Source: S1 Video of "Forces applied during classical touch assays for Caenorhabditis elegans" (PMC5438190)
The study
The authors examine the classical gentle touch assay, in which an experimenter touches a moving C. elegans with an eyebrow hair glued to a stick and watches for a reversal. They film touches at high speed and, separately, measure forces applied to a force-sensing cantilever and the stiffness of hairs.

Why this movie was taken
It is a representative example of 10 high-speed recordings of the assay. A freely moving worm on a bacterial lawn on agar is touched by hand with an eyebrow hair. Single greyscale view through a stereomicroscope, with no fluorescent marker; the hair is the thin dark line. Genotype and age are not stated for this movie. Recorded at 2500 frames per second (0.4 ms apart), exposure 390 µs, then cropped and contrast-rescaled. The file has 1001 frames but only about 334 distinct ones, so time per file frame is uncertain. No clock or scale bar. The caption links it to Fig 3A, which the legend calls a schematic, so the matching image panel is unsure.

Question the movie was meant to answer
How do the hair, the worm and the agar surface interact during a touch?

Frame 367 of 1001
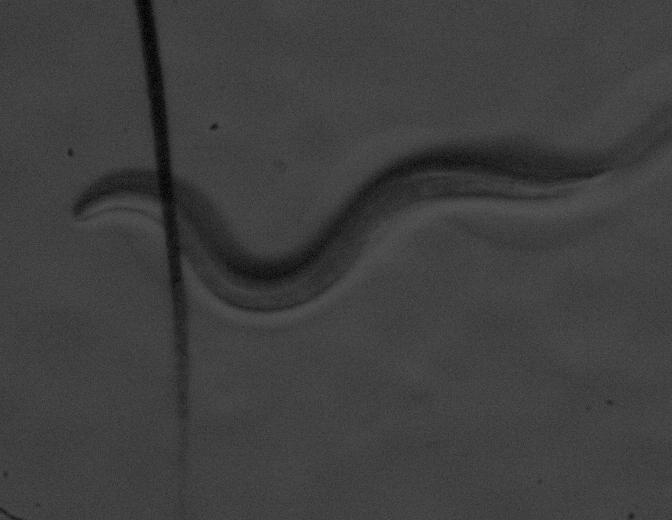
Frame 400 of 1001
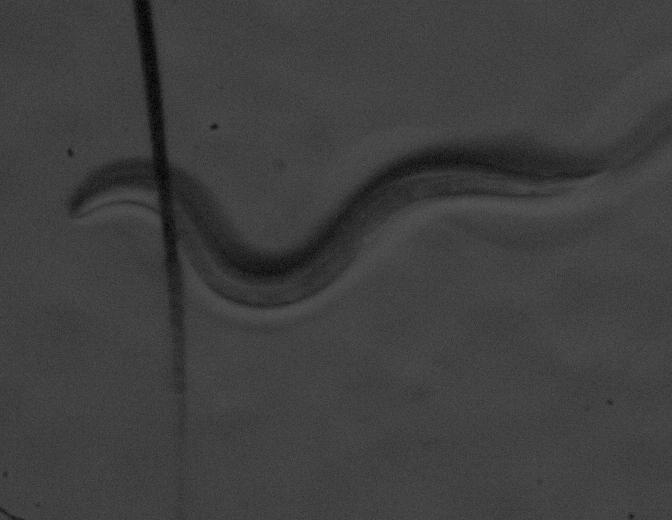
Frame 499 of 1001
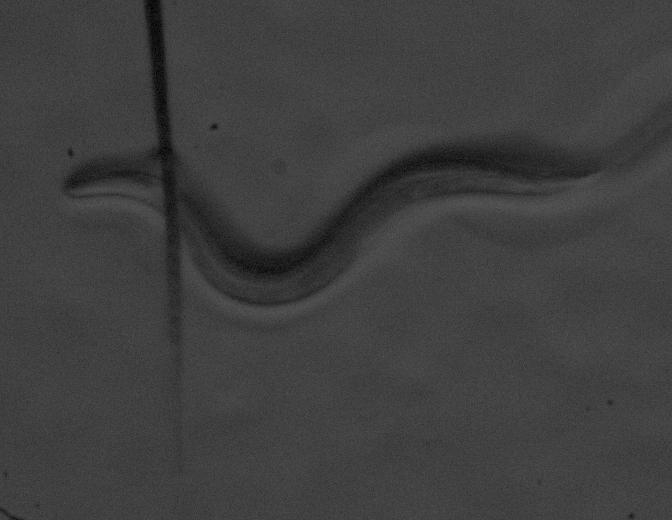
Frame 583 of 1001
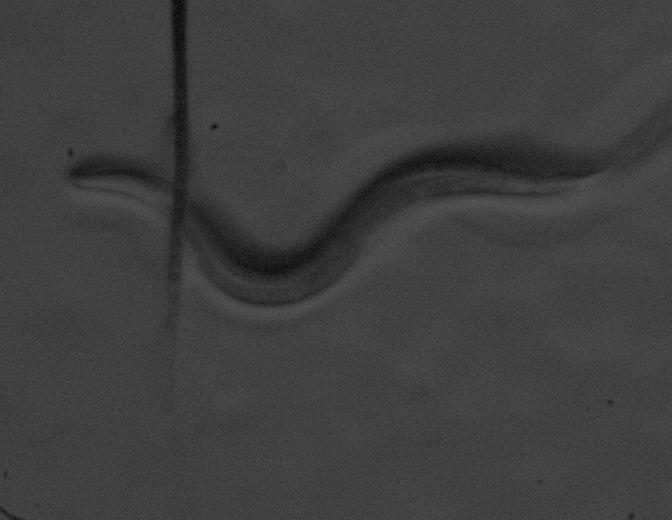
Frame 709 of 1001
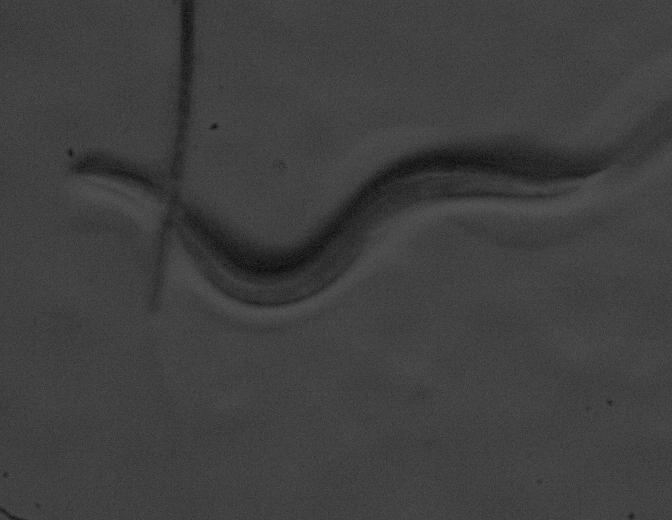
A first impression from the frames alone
A dark peak joins neck and hair, lets the hair slide through it, then detaches and rides away on the hair. Seen: a pointed dark peak grows on the neck's outer edge by frames 486-499. It stays near the neck while the hair keeps sliding toward the hand. It separates by about frames 543-571 and shrinks along the shaft. Inference: this is a liquid meniscus drawn from the film over worm and lawn, pinned to the cuticle until it breaks. Capillary and viscous pull would then add an outward, tangential load to the downward push usually assumed in this assay, and the end of that load would depend on when the bridge breaks. Alternatives are a stretched fold of cuticle, a slime or bacterial strand, or refraction by a deformed film. Travel away from the worm argues against a skin fold.

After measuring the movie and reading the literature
Touch hair pulls liquid-like wedge off worm
In one filmed touch, a dark wedge that is probably liquid stretches between a worm's neck and the hair sliding over it, lags behind the hair and thins away smoothly; the authors already say surface tension may add to the touch force but do not describe the wedge.

What cannot be tested comes first: there is one touch in one movie, seen from above, with no force readout and no change of wetness. Whether the feature is liquid, and whether it pulls on the worm, is inference.

When an eyebrow hair is drawn across a crawling worm, the usual picture is a solid fibre pressing on a solid animal. Here, from about frame 440, a dark concave tent rises from the hand-facing side of the neck with its tip on the hair. On a stationary background, a space-time plot along the hair separates three motions: the neck line stays within rows 172-174, the hair moves at 0.33-0.84 px per file frame, and the front lies between. The front is slower than the hair in 13 of 13 windows, by each of four ways of locating it. So the hair does slide through it, as the first reader said, and it is not a mark on the hair. It ends about 85 px from a neck that does not follow, which speaks against a fold of skin.

Two parts of the reader's description are not borne out. There is no discrete detachment: the outer film draws in to background by about frame 571, but the largest quick change in bridge darkness is 1.8-3.2 grey levels, where sudden loss of half the bridge would give 6-9. Nor does the peak ride on the hair for most of its life; it speeds up and only in the last window do two of the four estimates come close to hair speed. A faint late streak on the right does seem carried.

A thinning liquid wedge fits best (about 0.7). A slime strand or shading of a tilted neck remain possible, and the test for a paler, immersed hair was inconclusive. The load claim is weaker still: the neck was dragged 27 px toward the hand by frame 441, mostly before the tent formed, and does not recoil when the tent fades.

The authors partly anticipated this. Their Discussion says surface tension can pull the hair towards worm or agar, and Fig 3C, which is this recording, shows the peak unlabelled; the other figures do not bear on it. Matching Fig 3C by eye gives 65-70 ms for the event. Menisci on hairs lifted from liquid are measured elsewhere. What is left as new is one measured example: real, modest, and of unknown frequency.

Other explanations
1. Viscous bacterial or slime strand (0.15): would also stretch, be slid through and thin; not separable from lawn liquid here. The broad two-sided tent slightly favours a film.
2. Refraction or shading from a tilted neck or deformed agar or film surface, with no bridge (0.10): neck shading does broaden at frames 301-475; against it, a concave apex stays on the hair while the gap grows to 85 px.
3. Cuticle fold (0.02): the gap reaches 85 px while the neck line moves 2-3 px.
4. Fixed mark or debris on the hair (0.02 for the peak): against it, front slower than hair in 13 of 13 windows by four estimates. A small carried residue may explain the faint late right-flank streak.
5. File or stage artefact (0.01): against it, still specks and no repeat cadence in kept frames.

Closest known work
PMC5438190 (opened): same event; names surface tension as an added force and prints a still containing the peak, but does not describe, measure or time the wedge.
PMC4311649 (opened, passages): hair or trichome pulled from liquid forms a meniscus that snaps off, used to measure adhesion down to 10 uN, human head hair included. Same physics; no worm, lifting out of a liquid rather than sliding across an animal, and a snap-off not seen here.
PMC12856891 (abstract only, not opened): stretched capillary bridges with contact-line pinning on model surfaces.
PMC13518797 (opened by word search only; surface tension, capillary, eyebrow, menisc, water film gave no match): touch neurons sense surface mechanics.
No paper found describes a meniscus in the eyebrow-hair assay; only titles and abstracts of open papers were searched. Left as new: a measured example, in one touch, of a wedge that the hair slides through.

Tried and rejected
Index-matching test: inconclusive. Snap test on mid-bridge darkness: no step near the half-loss size. Neck recoil at wedge loss: none. Right-flank threshold front: unreliable after about 561; the steepest-edge track replaces it and is faster (0.41-0.62 at 561-597) than the threshold values (0.06-0.25 at 567-603). Speck tracking first failed through wrong coordinates and hair contamination, redone in a check. Head-tip tracking in a check locked onto a background speck; wedge-area counts there (left rising to 677 at 549, then falling to 492 at 609; right rising throughout to 254) depend on threshold and include hair blur, and the right-side rise does not fit simple thinning. Edge values after frame 612 are not used. In a check and a check the straightened frames were not valid before frame 180; no value from there is used.

